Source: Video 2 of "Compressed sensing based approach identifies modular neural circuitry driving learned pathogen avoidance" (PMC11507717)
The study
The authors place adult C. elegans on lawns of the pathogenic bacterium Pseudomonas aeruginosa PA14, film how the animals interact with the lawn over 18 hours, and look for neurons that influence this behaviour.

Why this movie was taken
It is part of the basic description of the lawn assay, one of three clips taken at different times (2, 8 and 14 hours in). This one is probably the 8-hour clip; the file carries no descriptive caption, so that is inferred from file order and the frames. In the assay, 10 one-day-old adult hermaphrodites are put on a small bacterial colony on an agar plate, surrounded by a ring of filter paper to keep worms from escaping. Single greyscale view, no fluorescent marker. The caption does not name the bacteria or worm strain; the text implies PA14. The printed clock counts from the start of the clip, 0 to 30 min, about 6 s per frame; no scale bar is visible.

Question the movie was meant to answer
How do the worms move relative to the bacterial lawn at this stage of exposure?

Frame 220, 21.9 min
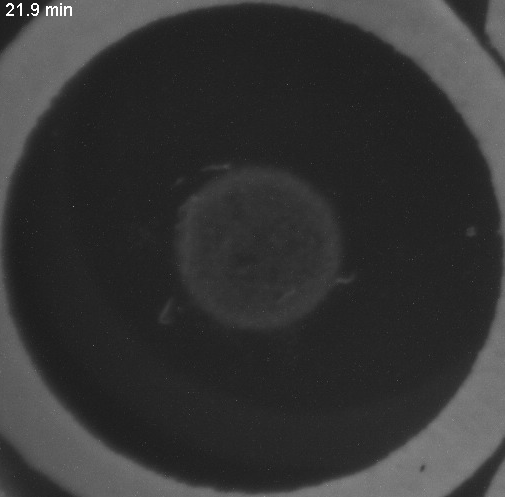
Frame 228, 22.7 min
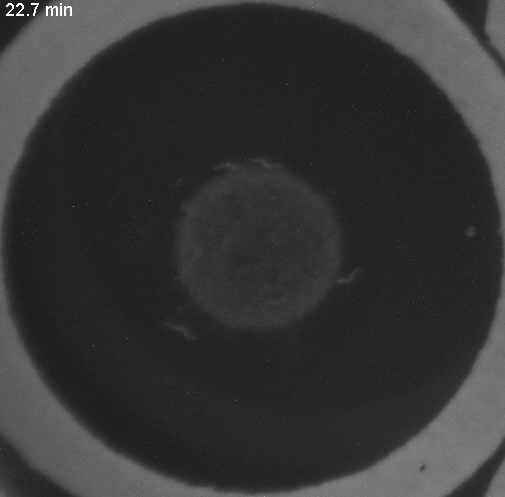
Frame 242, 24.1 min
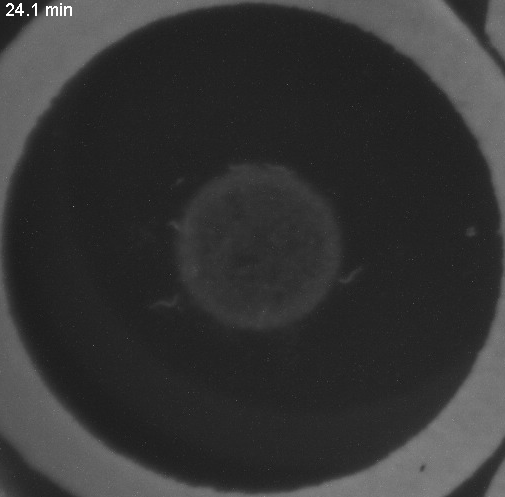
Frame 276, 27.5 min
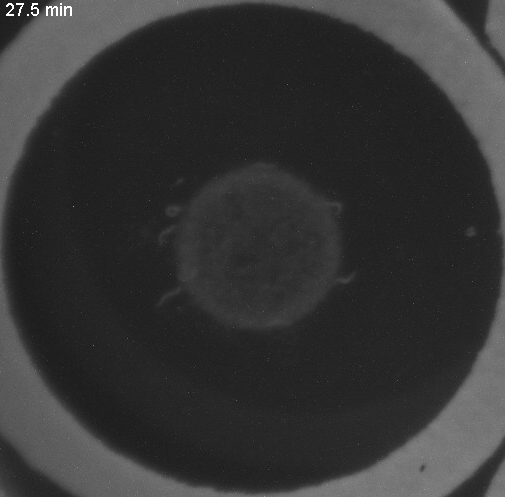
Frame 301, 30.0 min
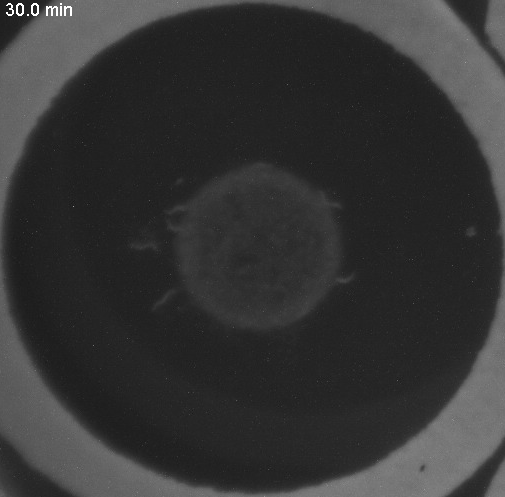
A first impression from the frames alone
Several separated worms converge on a radial half-in, half-out posture. Seen: the worm on the side opposite the outside pair holds one end at the rim with its body pointing outward from about 8.8 min. By 27.4-30.0 min about five worms on different sides point roughly radially, one end at or near the rim and most of the body on bare agar. Earlier edge residents mostly lay along the rim. Inference: this may be a distinct intermediate state, perhaps feeding or sensing with the head while the body stays off the pathogen, rather than a snapshot of crossing. The reverse polarity (tail in food, head sampling air) is equally possible, because head and tail cannot be told apart. The notes mention the posture but not its spread through the group or the change from tangential to radial.

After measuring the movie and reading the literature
Worms stall at the pathogen lawn's edge
Late in this clip several worms rest with one end at the edge of the bacterial lawn and the body on bare agar; for three of five this looks like the stalled re-entry the paper already reports, and a switch of the whole group to this posture is not confirmed.

Late in the 8-hour clip, do worms around a lawn of pathogenic bacteria take up a shared half-in, half-out posture, and is it a state of its own? The tests that would decide the second part cannot be run: there is no harmless-lawn movie, and heads and feeding cannot be resolved.

The group change is not supported. Worms within 45 degrees of radial stay at about one per frame from minute 9, apart from one low bin, while those lying along the rim increase. Only a loose 60-degree cut rises, from 1.2 to 2.4 per frame. At frame 292, two of five rim chords pass even that cut.

The posture itself is real. About five worms, or parts of them, protrude in the last two minutes. The right-hand worm stays 10.5 min, leaves, and returns for at least 9.2 min.

Direction of approach gives a partial answer on polarity. In three of the five (right, lower left, upper left) the worm arrives from bare agar, and the end that led the approach is the end on the rim. These look like returning animals that stop on contact, and the rim end is probably the head. The upper-right worm seems to be the reverse: it travelled along the rim with its outer end leading and then slipped its trailing end in. The fifth is unresolved. Earlier, one left worm emerged from the rim and protruded for about 2.6 min. So the posture mixes entries and exits. End mobility gave mixed results and does not settle polarity.

At 2 hours a single returning worm holds the same pose for under a minute before going in. At 14 hours worms point at the lawn for minutes, but some stop just short of it. Longer holding with exposure fits, though from one event at 2 hours.

The paper already reports this. It says worms stall for long periods on contact with the edge, cites this video for rising latency, and shows the pose in Figures 1C, 1E and 5G. One caution: its Figure S1C, apparently from harmless lawns, shows mean delays of several minutes in some lines, so minutes-long pauses may not be unique to pathogen.

Related papers describe patch rejection on harmless food and head pokes of the opposite polarity. What remains new is small: body angle, simultaneity and a possible tail-in minority. Higher magnification with pumping, plus the same scoring on harmless lawns, would test whether stalled worms feed.

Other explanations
1. Reverse polarity or incomplete exit (tail in, head out) as the main explanation: about 8%. For: upper-right worm and the left worm in 236-262. Against: approach direction in 3 of 5 late protruders.
2. A distinct half-in state with feeding or sampling by the head while the body stays off: about 7%. For: bouts of 9-10 min in one place. Against: a returner at 2 h takes the same pose on its way in; the right worm's first bout ended in withdrawal. Not tested: head identity, pumping, harmless lawns.
3. A coordinated group switch to radial: under 3%. Against: strict radial count flat, tangential count rising.
4. Oxygen or bordering at the thick rim: could explain tangential residents; untested, about 2%.
5. Segmentation or display artefact: excluded for the posture itself by direct view.

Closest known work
Nearest: PMC11507717 (opened), the source, and its eLife version PMC12890250 (opened, passages). Same assay, same movie, same stall on contact with the edge. What is left as new is only the body angle, how many worms show it at once, and a possible tail-in minority; the first two gave no clear group effect.
PMC12422737 (opened, passages): worms slow at and reject patches on encounter, posture with head on the patch edge analysed; harmless dilute OP50.
PMC10752585 (opened, passages): head pokes, pauses and reversals at the lawn boundary; head out and body in, on harmless food.
PMC9548130 (opened, passages): PA14-exposed worms reverse on meeting drops of the bacteria; no long edge stall in the passages read.

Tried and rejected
Angles from pixels outside a fitted circle misjudged rim worms; replaced by a local edge and end-to-end chords. The unwrapped rim map shows long stationary sites of both radial and tangential type. Tip mobility as a head marker gave mixed results and is not relied on. The 14 h automatic contact count was checked by eye and partly reflects near misses.

